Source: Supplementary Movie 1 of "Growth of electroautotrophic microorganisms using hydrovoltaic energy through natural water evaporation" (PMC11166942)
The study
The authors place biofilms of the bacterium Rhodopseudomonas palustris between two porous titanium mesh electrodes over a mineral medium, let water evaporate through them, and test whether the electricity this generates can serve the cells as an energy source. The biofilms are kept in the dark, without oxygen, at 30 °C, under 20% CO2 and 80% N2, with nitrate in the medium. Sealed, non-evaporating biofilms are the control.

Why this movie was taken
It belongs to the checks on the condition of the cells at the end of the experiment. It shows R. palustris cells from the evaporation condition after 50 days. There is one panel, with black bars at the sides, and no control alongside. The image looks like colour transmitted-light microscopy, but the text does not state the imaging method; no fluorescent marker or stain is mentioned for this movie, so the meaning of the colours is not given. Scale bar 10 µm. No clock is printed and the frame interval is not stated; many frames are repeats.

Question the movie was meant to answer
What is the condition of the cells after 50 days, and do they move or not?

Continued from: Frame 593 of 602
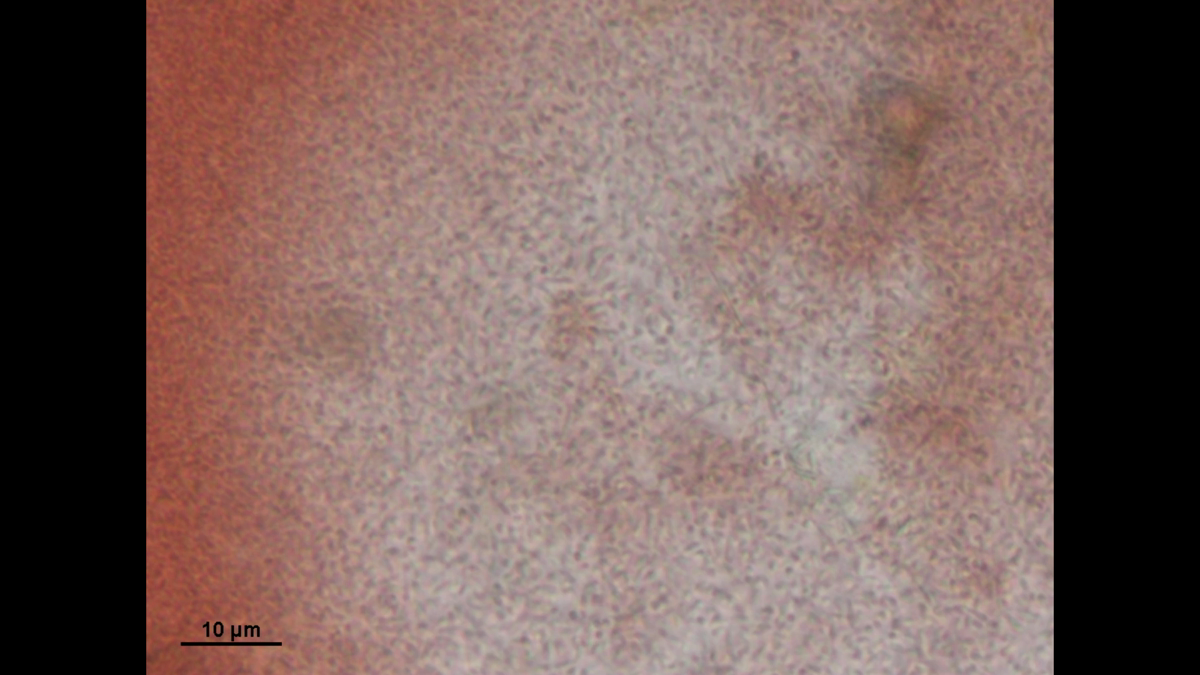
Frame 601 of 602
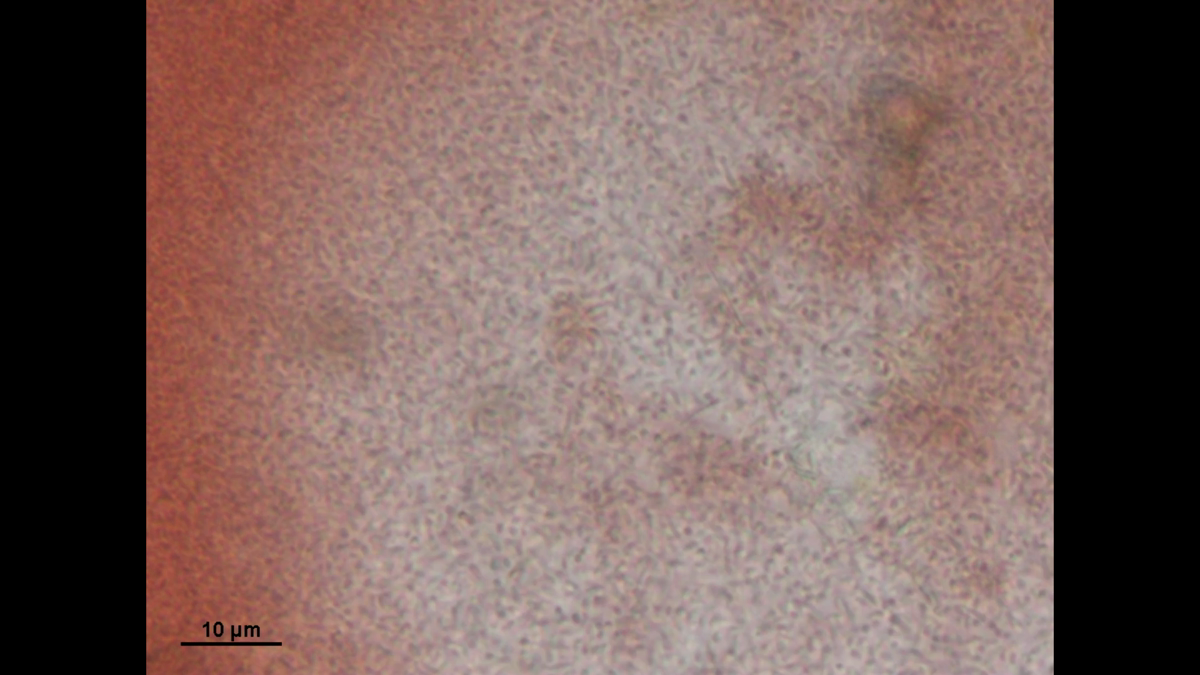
The community recoils as the flow pulse ends. The loose cells stop sweeping together and return to random steps, while the displaced attached cells spring back within one new image. The tuft recovers about a third to a half of its 0.3 µm displacement, the small group below it more than half, and the edge of the lower clump nearly all of it. Cells resting loosely on the surface would have been carried off, so these are held by an elastic tether, probably polar adhesin or matrix. The tuft's rods look slightly splayed, as expected while tethered cells swing back.

The clump below the large dark body does not move and keeps its short outward-pointing rods. The blurred body near the dense margin looks fainter again, probably because the sweep changed which cells lie over it.

The loose rods stay mobile to the end, but neither their random steps nor this passive sweep separates flagellar swimming from thermal motion.

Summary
In the dark, without oxygen, *R. palustris* must get its energy without light. The experiment tests whether evaporation-driven electricity can supply it, but this movie shows only the cells afterward, not current, electron uptake or growth.

Two kinds of cell behaviour coexist throughout. Over somewhat more than half of the field, free rods move about 0.3–0.4 µm between successive new images and replace their local arrangement almost completely within about five, at an unchanged pace. Over about a third of it (the clumps, parts of the thick margin, the small tuft) the same individual rods keep their places, probably held by polar adhesin or matrix. Beside the margin the free cells also share a slow drift of about 0.03–0.08 µm per image, probably creeping liquid. The tuft leans about 0.4 µm toward the margin from the middle to the end of the movie. Between frames 589 and 593 a pulse of flow carries the loose cells together by about 1 µm and pushes the tuft about 0.3 µm; the tuft then springs partly back. Changes in the blurred bodies and in how clearly the clump fringe shows are probably free cells passing over fixed structures. Only about every fifth frame is a new image, and the interval is unknown, so real rates cannot be given.

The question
The movie answers this partly. After 50 days the cells are abundant and, where they resolve, mostly intact in outline, without obvious wholesale lysis. The loose rods do move, and the authors describe the cells as keeping good motility.

The movie does not show clearly that this movement is flagellar swimming. Isolated rods can be followed for several images, and their steps do not persist in direction: mean squared displacement rises in proportion to time, and no large subset of cells moves faster in straight runs. Swimming that turns within one interval would be missed. Thermal motion is enough: a rod this size should by calculation diffuse about 0.4 µm² per second in dilute water, so the measured 0.03 µm² per image would need only about 0.1 s between images. In other work, dark carbon-starved cells of this species fell to about half their viable count in 10 days (PMC4159045), so intact outlines alone are weak evidence of life. Viability, an energized membrane and any benefit from evaporation are plausible but unproven without a sealed or killed-cell comparison.

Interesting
1. The tuft bends with the flow pulse and recoils (frames 589–601), and the edge of the lower clump does so almost fully. I am confident the cells are elastically tethered, unsure by what; the unipolar adhesin is a candidate. Lectin staining, an adhesin mutant and controlled flow would test it.

2. The cell-poor patch between the lower clumps keeps its border of attached rods (frames 1, 171, 331, 459, 601), and fixed thin lines about 5–7 µm long run along the clump border facing the tuft. A transparent particle, matrix, a filament of cells or a fibre could explain these. I am confident they persist, unsure what they are. Matrix and DNA staining and optical sectioning could tell.

3. The thick margin and clumps stay strongly tinted after 50 dark days. Cells may retain or still make photosynthetic pigments. My confidence is low, since thickness and illumination also affect tint. Pigment extraction, absorption spectra and comparison with day 0 and sealed controls would test this.

